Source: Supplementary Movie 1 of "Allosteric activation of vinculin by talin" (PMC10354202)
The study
The authors combine simulations, single-molecule force measurements, test-tube actin assays and cell imaging to ask how vinculin and talin regulate each other. Part of the work compares how normal and designed mutant vinculins act on actin filaments.

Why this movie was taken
It is the actin-only control for those assays, with no vinculin or talin fragment listed. There are no cells: purified rabbit skeletal muscle actin (0.6 µM, 20% of monomers labelled with Alexa Fluor 647, shown in cyan) is injected into a PEG-coated flow chamber in polymerization buffer containing methylcellulose. It is filmed by TIRF microscopy, which shows fluorescence close to the glass. Single panel. The clock runs from 00:00 to 14:55, apparently minutes:seconds, so about 5 s per frame over 180 frames (the methods state 15 s intervals). Imaging began about 2 min after injection according to the methods; whether the clock includes this is not stated. The scale bar length is not given for the movie.

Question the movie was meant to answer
How do actin filaments behave over time, individually and relative to each other, when no vinculin is added?

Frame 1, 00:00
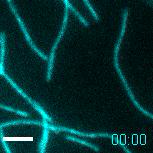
Purified actin is assembling here with no cell and no partner proteins. ATP-actin monomers join into polar, two-stranded filaments, and the Alexa 647 label on a fifth of them makes each polymer visible. From other work, nucleation is the slow step and elongation is then favourable. At 0.6 µM, barbed ends should add roughly five subunits per second, close to 1 µm per minute, while pointed ends sit near their critical concentration and barely change. Methylcellulose crowds the filaments down toward the glass, into the TIRF layer, and can also push them side by side by depletion. The control therefore asks how much growth, sliding and bundling actin shows on its own, before any effect is credited to vinculin.

Nucleation and elongation are already well advanced, as expected if filming began minutes after injection: long filaments coexist with several free ends, and dark gaps remain between them. The filaments bend gently, as semiflexible polymers do, and the long isolated one gives a fairly even signal, consistent with a single filament. The brighter, thicker stretches near the junction, where several filaments meet, probably contain two or more overlapping or aligned filaments. A single frame cannot separate crossing from bundling, nor tell which ends are barbed.

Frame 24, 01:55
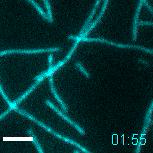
The filaments are moving and rearranging far faster than they could by growing. Even between frames 5 s apart, most change position, curvature and neighbours, so few can be followed with confidence. Polymerization at about 1 µm per minute only shifts ends. Whole filaments are therefore probably diffusing and sliding over the PEG surface, which gives them no evident anchors, with residual flow perhaps helping. Changing angles between neighbours argue against stage drift alone.

Short filaments make only brief contacts: a many-armed junction at 01:35 has lost its extra arms by 01:40. Beneath it, what looks like the same two long filaments keep crossing from about 01:20 to 01:55 while the crossing slides, so length and entanglement may hold some neighbours together. Side-by-side overlaps do not stay locked, as expected without a crosslinker, although methylcellulose crowding may add weak attraction. The thick stretches noted at 00:00 were thus probably passing overlaps.

Short free filaments have occupied the sparse area since about 00:10; they may be new nuclei, fragments or arrivals. Total visible filament length stays nearly level over these two minutes, so net elongation cannot be read.

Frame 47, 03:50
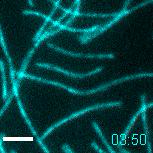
The filaments keep bending and sliding without locking together, and the formerly sparse area now holds several medium-length single filaments. Three lie roughly parallel at 03:50, yet stay clearly apart, with even signal. Their changing curves fit thermal bending of a semiflexible polymer on an unanchored surface. A broad, faint end nearby is probably a tip swinging during exposure.

Mobility seems to depend on length. Short filaments come and go within 5–20 s, whereas what looks like the same pair of long filaments still crosses at the left, though the crossing shifts. Drag and entanglement probably slow the long ones. Elsewhere, a thick aligned stretch at 02:35 has already opened by 02:40, which supports passing overlap over stable bundling.

More polymer is now in view: total filament length has risen by roughly a third over its level in the first two minutes, and the free filaments are longer than the earlier short pieces. Elongation predicts both, but arrivals from solution or from neighbouring regions could contribute too.

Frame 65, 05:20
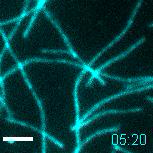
Filaments now align into small groups and then splay apart again, as expected if crowding brings them together but nothing crosslinks them. At 04:50 several share a thick stretch and fan out at one end; by 05:05 they have largely opened into separate curved strands. By 05:20 there is a bright meeting point with arms at many angles and short ends poking through, so overlapping signal, not a parallel bundle, probably explains its brightness. Depletion by methylcellulose likely favours such brief pairing, and thermal bending undoes it.

Several contacts look like branches, but no Arp2/3 was added, so these are probably tips or sides resting on neighbours.

One long filament, spanning the field from 04:20 to 05:05, seems to bow and shift without leaving, which supports slower motion of long polymers. Its ends lie out of view, so its growth cannot be measured.

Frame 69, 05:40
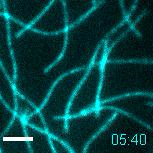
The bright meeting point from 05:20 has come apart within about 20 s, which supports overlap of independent filaments rather than a bonded node. Its filaments swing into a steeper, nearly parallel arrangement, share a thick stretch for a few frames, then part again; by 05:40 two have separate lower ends and converge only toward their upper ends. Depletion by methylcellulose probably draws them together, but without a crosslinker bending and sliding soon undo the pairing.

The branch-like contacts also fail as branches: filaments that seemed to end on the side of a neighbour at 05:20 let go, and by 05:40 one crosses a neighbouring filament with its free tip projecting beyond. A true branch would hold both its angle and its base.

What looks like one long filament keeps crossing the centre while its left part swings down into an S-shaped curve. Ends probably explore faster than the middle, which neighbours hem in. Such motion hides any elongation.

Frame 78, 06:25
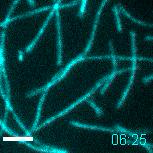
Two long filaments that had been crossing now lie side by side along a lengthening stretch, perhaps zippered by depletion attraction from methylcellulose. At about 06:10 they still diverge soon after meeting in the centre. By 06:15 the lower end of one is free in open space. By 06:20 that end has swung toward its neighbour and past it, so the two share a short stretch, and by 06:25 the paired stretch is longer. The pair is loose: both strands can be partly resolved, and they splay apart at each end. Crossings can therefore turn into side-by-side contacts without any crosslinker, which matters when judging bundling by vinculin.

Several short filaments now occupy the right side. One abuts a long filament like a branch, but nothing similar sat there 5 s earlier, so growth from its side is unlikely. Arrival from solution or breakage would fit better, though no break is seen.

A compact bright spot appears at 06:20 and moves by 06:25. A similar spot came and went toward the lower left at 05:00–05:30, so this is probably a drifting oligomer or aggregate that enters and leaves the view, since a fresh nucleus should be dim.

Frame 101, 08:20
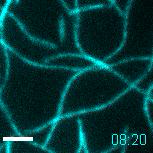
Actin keeps trading partners here, without a clear gain in polymer and without lasting bundles. Total visible filament length at 07:00–08:20 is about a tenth below its level at 05:00–05:55. Several long, curved filaments run out of view by 08:20, but isolated short pieces are no rarer than around 06:25. Barbed-end elongation probably continues, so the dip more likely reflects filaments sliding out of the field or away from the glass than disassembly.

Side-by-side contact keeps forming and dissolving. Several filaments align at 06:45, gather near the centre by 07:05 and converge on a bright hub at 07:20. By 08:00 that area holds mostly thin, separate crossings, and at 08:20 a new short, thick stretch opens into individual strands at both ends. The zippering noted at 06:25 therefore did not mature into a stable bundle, as expected for weak attraction without a crosslinker.

From 07:25 to 07:40 what looks like one filament bows broadly, most deeply as a U at 07:40, a shape gone by 07:50. Thermal bending may suffice, but neighbours or flow probably help hold such curves; two overlapping filaments could also mimic one.

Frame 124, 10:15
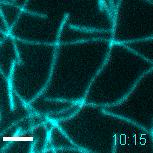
Filaments can stay paired for longer than most earlier contacts, yet the pairing still comes undone. Two long filaments bow together at 09:00, with a gap between them where they are not held. From about 09:15 to 10:10, nearly a minute on the clock, what looks like one Y-shaped pair persists: two strands share a stem toward the lower left while the fork point shifts and other filaments join and leave. By 10:15 the fork has given way to a tangle of curved strands and bright knots. Depletion attraction may support the shared stem, and crowding by neighbours may prolong it; without a crosslinker, bending and sliding still peel it open.

A short, bright, nearly straight rod lies at the left at 10:10 and again, shifted and slightly bent, at 10:15. It is probably two or more filaments in register, since pairing both brightens and stiffens actin.

One or two very short pieces drift and turn in the open area in almost every frame from 09:30 to 10:05, with no clear lengthening. The population is thus not simply lengthening. New nuclei, fragments or arrivals could supply such pieces, and single-filament growth remains unmeasurable.

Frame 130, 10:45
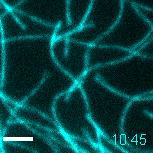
Actin filaments meet, align briefly and cross without joining. What look like the same two long filaments start apart at 10:15. The lower part of the left one swings toward its neighbour until the two run almost side by side at 10:30, then they meet in a Y at 10:35. By 10:40 that contact has become an X, and at 10:45 the arms below it curve apart. Depletion by methylcellulose probably favours the contact, but with no crosslinker to lock it, sliding and bending turn alignment back into crossing.

The bright rod of 10:15 is still straight at 10:20 but cannot be identified by 10:25, so it did not last here as a recognisable bundle, though it may have drifted away.

Toward the bottom, the earlier tangle gives way to several long filaments running roughly parallel on a diagonal, many with visible gaps. Crowding of long, stiff polymers, or weak flow, could align them this way without bonds. A long transverse filament appears to persist throughout, only undulating, which again fits slower motion of long polymers.

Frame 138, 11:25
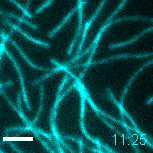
Actin filaments gather into a many-armed hub, and part of that hub then slides into side-by-side alignment, still with no motor or crosslinker present. The X of 10:45 opens into scattered crossings by 11:00. Two bright meeting points form by 11:10, and arms converge on one star-shaped centre at 11:20. By 11:25 the arms to the upper right have spread into separate strands, several with free ends, while a thick stretch on the other side splits below into two strands.

The star resembles an aster, but without myosin to pull filaments in, chance overlap and entanglement are the likelier causes. Depletion by methylcellulose probably favours the thick stretch, whose persistence is untested.

What looks like the same free tip projects less far beyond the hub at 11:25 than at 11:20. Lengthwise sliding or a shifted crossing would explain this; depolymerization is too slow to do so in 5 s.

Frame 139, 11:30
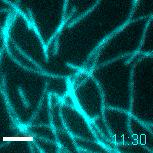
The star-shaped hub is coming apart while its thick stretch seems to lengthen, so loss of contacts and gain of side-by-side pairing occur together within 5 s. If this is the same stretch as at 11:25, the fork where its strands separate has moved well down its length and the aligned part is longer and brighter, as expected if depletion by methylcellulose zippers neighbours together. It has thus probably outlasted one frame, but so much moved that other filaments could have replaced the originals. It still frays into strands below, so it remains loose.

Meanwhile, filaments that shared the hub's upper part now cross at a separate, smaller meeting point, joined to the thick stretch by only faint strands. This favours chance overlap over an organised aster.

Beside the thick stretch, one strand appears to turn a sharp corner. Actin is too stiff to bend that tightly with ease, so overlapping tips are likelier than a kink, though a strained filament about to break cannot be excluded.

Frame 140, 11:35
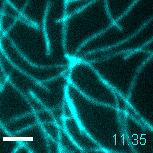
The thick side-by-side stretch has probably survived another 5 s as a unit, while the looser contacts around it are remade. It has swung to a steeper angle and shifted downward, but keeps a similar length and brightness, and a small bright contact beside it seems to have moved down with it. Filaments in register, held by depletion from methylcellulose, could move together like this; exchange of strands cannot be excluded. Lengthening has not visibly continued, and below it now narrows toward a thinner strand rather than an open fork.

Above it, filaments again converge on a compact, many-armed hub, so the break-up described at 11:30 was only partial or brief. Entanglement may bring the same long filaments back together, without needing an organised aster. Elsewhere contacts fail: the V at the upper left has opened, leaving separate filaments with free ends. The sharp corner beside the thick stretch is no longer recognisable, which fits overlapping tips better than a lasting kink.

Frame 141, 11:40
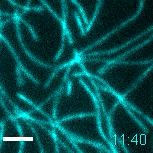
The thick side-by-side stretch, which had probably lasted since 11:25, has come undone within 5 s. No comparably bright stretch remains there; instead two thinner strands run down beside each other with a clear gap, meeting only near the bottom. They may be its former members, peeled apart and swung sideways, or other filaments that replaced it. Either way, even a long overlap was not locked in place. Methylcellulose may add attraction along the overlap, but nothing in view measures it, and filaments stacked at slightly different heights would look paired without touching. Without a crosslinker, bending and sliding can apparently still open the overlap.

The hub persists nearby, smaller and with several arms toward the right in similar places, so long entangled filaments again outlast a pairing.

A short, bright rod now lies where the upper part of the thick stretch was. It could be a fragment, but no break is seen, and a landing short filament fits equally well. The sharp V near the top is probably two overlapping tips, since actin rarely bends so tightly.

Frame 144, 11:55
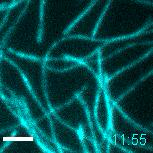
Actin filaments are regrouping from one hub into side-by-side contacts, still with no crosslinker. The hub lasts to 11:45 as a compact knot, but by 11:50 its place is taken by a thick stretch running into a second bright crossing, perhaps because arms slid into register under depletion by methylcellulose. At 11:55 only a short bright piece of that stretch remains recognisable. Near the crossing, two strands now meet above and below but bow apart between, enclosing a lens-shaped gap. Attraction probably holds them only in patches while bending or trapped slack separates the rest, although two crossings would look the same.

Toward the lower left, filaments that crossed at several angles at 11:40 run roughly parallel by 11:50 and form a broad, bright band by 11:55. This is among the largest alignments so far, probably several filaments crowded together. Its frayed, diffuse upper part, perhaps blurred by movement during exposure, argues against a tight bundle, and whether it lasts is untested.

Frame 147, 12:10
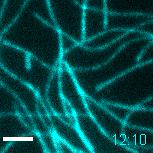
The broad band of 11:55 proves to have been a passing alignment, because its filaments come apart almost at once. By 12:00 it has loosened into several distinct strands crossing at shallow angles, and by 12:05 thin filaments with clear gaps occupy its place. Crowding can therefore gather many filaments without locking them, even in one of the largest groupings so far.

The two strands around the lens-shaped gap seem to do the reverse, then follow the same course. A single thick stretch lies there at 12:00, as if depletion by methylcellulose had closed the gap, but by 12:05 only crossings and separate strands remain. By 12:10 another bright stem has formed nearby and already fans into diverging strands below.

To the right of that stem, long filaments now take gentle S-shaped curves. Thermal bending probably produces these, perhaps with neighbours pinning some points while slack bows out between them. Filaments toward the lower left still share a diagonal, so loose alignment outlasts individual pairings.

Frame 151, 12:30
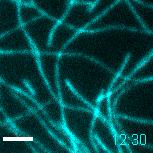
Actin filaments keep sliding past one another, and two apparent sharp corners now prove to be filament ends touching. At 12:20 a steep filament seems to fold at its top into one running up and to the right; by 12:25 its upper end is free and the other filament passes separately. A second corner, formed by two tips at 12:25, is gone by 12:30. This strengthens the earlier reading of overlap rather than kinking.

What looks like one free-ended filament lies clear of the bright stem at 12:10, meets it by 12:15, then crosses the steep filament with its tip projecting beyond at 12:20 and 12:25. Lengthwise sliding probably carries the tip across; elongation should be too slow.

Bright paired stretches at 12:15 and 12:20 mostly give way to thinner strands, while a new hub forms at the lower right by 12:30. The lower-left diagonal alignment survives, probably because crowding restricts rotation more than sliding.

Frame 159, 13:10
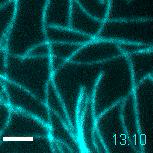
Actin filaments in the lower centre have formed a loose, brush-like array, with bodies running steeply together and several free ends reaching into the gap above. One or two such tips at 12:35 and 12:45 are joined by more by 12:50, and a similar fringe remains at 13:10. Crowding probably favours this shared orientation, while exposed ends swing more freely than bodies hemmed in below. The tips' polarity is unknown, and growth cannot be separated from sliding.

Within the brush, pairing is less stable than alignment. A bright V-shaped stem at 12:55 is gone by 13:05, when mostly separate strands fill the area, yet another thick stem, frayed at its top, stands nearby at 13:10. Depletion by methylcellulose probably keeps remaking such contacts without locking them.

The lower-left diagonal order is less durable than I suggested: broad arcs interrupt it at 12:55, though diagonal strands return by 13:05. A U-shaped filament with two free ends at 12:50 is unrecognisable 5 s later, which fits transient bending, although overlapping filaments could look the same.

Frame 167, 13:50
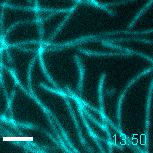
The brush of actin filaments outlasts the pairings within it. The thick stem of 13:10 has already opened into separate strands by 13:15, yet free tips still face the gap above at 13:25. By 13:35 several of these filaments lean together toward the left as a diagonal array. Steric crowding probably makes neighbours reorient together, perhaps helped by weak flow, without bonds between them. By 13:50 the order is looser: a new bright stretch, probably aligned by depletion, frays into several strands below, while other tips stand steeply apart.

A short filament crosses a long one at 13:30, with both ends visible. What looks like the same piece lies on only one side by 13:35, resembling a branch. Sliding explains this better than growth from the long filament's side.

Above the gap, long transverse filaments keep similar courses from 13:25 to 13:50 while their shared stretches shift, again consistent with slower motion of long, entangled polymers.

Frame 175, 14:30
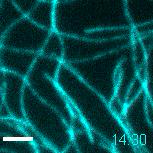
The brush of actin filaments is first crowded together, then largely dispersed, so collective alignment is also reversible without a crosslinker. By 14:05 its bodies lean into a tight diagonal array. At 14:10 a thick stem with free upper ends opens into strands below, and by 14:15 many filaments overlap in a broad, diffuse patch. Blur from movement during exposure may add to that breadth. Depletion by methylcellulose, steric crowding and perhaps weak flow could gather them this way.

Two long strands converge into a bright shared stretch at 14:25, but by 14:30 wide gaps separate diagonal filaments, and the nearby thick stretch forks below. The common orientation thus partly survives while its contacts are remade.

At the right, two strands at 14:30 enclose a narrow loop. A hairpin that tight would strain actin, so two filaments touching at both ends are likelier, possibly the short parallel pair seen nearby at 14:25. Growth remains unmeasurable.

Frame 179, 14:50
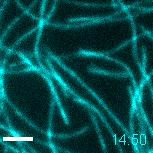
Actin filaments are still trading partners near the end of the movie, so a network with about twice the filament length in view at the start has not matured into stable bundles. A Y-shaped pair near the top, with a bright shared stem, was already present at 14:25 and lasts to about 14:45 while its fork shifts. By 14:50 its strands separate above the contact as well, leaving an X-like crossing. Depletion by methylcellulose may help hold such a stem for tens of seconds, until sliding or bending opens it.

At the lower right, filaments gather into a broad, bright alignment at 14:40, but fan into separate strands, one with a free tip, by 14:45. Meanwhile others converge toward the left of centre by 14:50 and splay at both ends, so pairing moves rather than accumulates: bright, multi-filament stretches make up no larger a share of the network than at the start.

The narrow loop of 14:30 is gone by 14:35, where separate free tips lie nearby, favouring two touching filaments over a hairpin. Transverse filaments near the top keep similar courses, again probably slowed by their length and entanglement.

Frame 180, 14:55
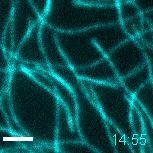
Actin ends the movie as it has behaved throughout: entangled, mobile and unbundled. What looks like the same free-ended filament goes from a strong arc to nearly straight within 5 s as its tip swings upward. Such fast relaxation fits a semiflexible polymer released from a neighbour or bent by thermal motion, perhaps with weak flow.

Contacts are remade around it. The thick stretch at the right shrinks to a compact crossing with strands fanning below, and the convergence left of centre opens into separate filaments. The long transverse filament near the top loses its short, bright partner and is left thin and wavy, supporting overlap as the source of thick signal. Meanwhile, a new broad stretch below centre already forks.

Without vinculin, crowding and probably depletion thus bring filaments together only briefly. Lasting bundles under matched conditions would point to added crosslinking, whereas brief pairing alone would not. Elongation rates remain unmeasurable here.

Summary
Purified actin assembles here without cells, motors or crosslinkers. From other work, monomers nucleate slowly and then add mainly at barbed ends, while methylcellulose crowds filaments toward the glass and, from about 0.2%, can itself bundle dense actin (PMC2443286). At 00:00 several long filaments and free ends already surround wide gaps, so early assembly was missed. Filaments bend, slide and cross throughout, and short ones are present from 00:10 on. Total filament length in view is level for two minutes, rises by about half by 05:00–05:55, dips by about a tenth at 07:00–08:55, then climbs to about twice its starting value. Elongation probably drives the rise, but arrivals cannot be excluded. Side-by-side pairs form and come apart: two filaments zipper at 06:25, a Y-shaped pair lasts from about 09:15 to 10:10, and a star-shaped hub at 11:20 gives way to a thick stretch that opens by 11:40. From about 12:35 a loose, brush-like array forms, then largely disperses by 14:30. At 14:55 the filaments remain mobile, overlapping and mostly resolvable as separate strands.

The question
Mostly answered. Without vinculin, individual filaments bend, slide and swing their tips, while neighbours cross, align and separate repeatedly. Accumulation into stable bundles is not seen. The clearest evidence is the thick stretch of 11:25–11:35 lost by 11:40, the broad band of 11:55 dispersed by 12:05, and the Y-shaped pair of 14:25–14:45 opened by 14:50. Brightness agrees: although filament length doubles, bright stretches fall from about 15% of it to 5–8%. In the matched movie with designed vinculin 5M and talin peptide, the brightest filaments instead become several times brighter and some thick bundles hold their place for over a minute. Successive frames also resemble each other more in the two vinculin movies compared (correlation 0.50–0.89 against 0.27 here), though sparser filaments or surface attachment could contribute. Single-filament growth is not answered, because ends leave view, slide or overlap, and filament identity is often uncertain. The clock also conflicts with the stated 15 s interval, so absolute durations are uncertain.

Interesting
Long filaments seem to keep their courses while short ones come and go (a crossing of two long filaments, 01:20–01:55; transverse filaments, 13:25–14:50). Drag and entanglement could explain this. Confidence is moderate, since long filaments are also easier to recognise. Tracking sparsely labelled filaments of known length, at several densities, would test it.

Shared orientation can outlast individual pairings (the brush, 12:35–14:15). Steric crowding, weak flow or both could orient filaments without bonds. I am fairly sure of the alignment, but not its cause. Measuring orientational order across larger fields, with flow stopped or reversed and filament density varied, would separate them.

Paired stretches last from one frame to nearly a minute on the clock (the Y of 09:15–10:10) and usually open by fraying or forking. Weak depletion attraction competing with bending and sliding could set this lifetime, but entanglement or filaments stacked at different heights could also make pairs seem to persist. Confidence is moderate for reversibility and low for mechanism, because brightness alone cannot count filaments. Two-colour filaments, varied methylcellulose and salt, and faster imaging would test it, giving a baseline for vinculin crosslinking.

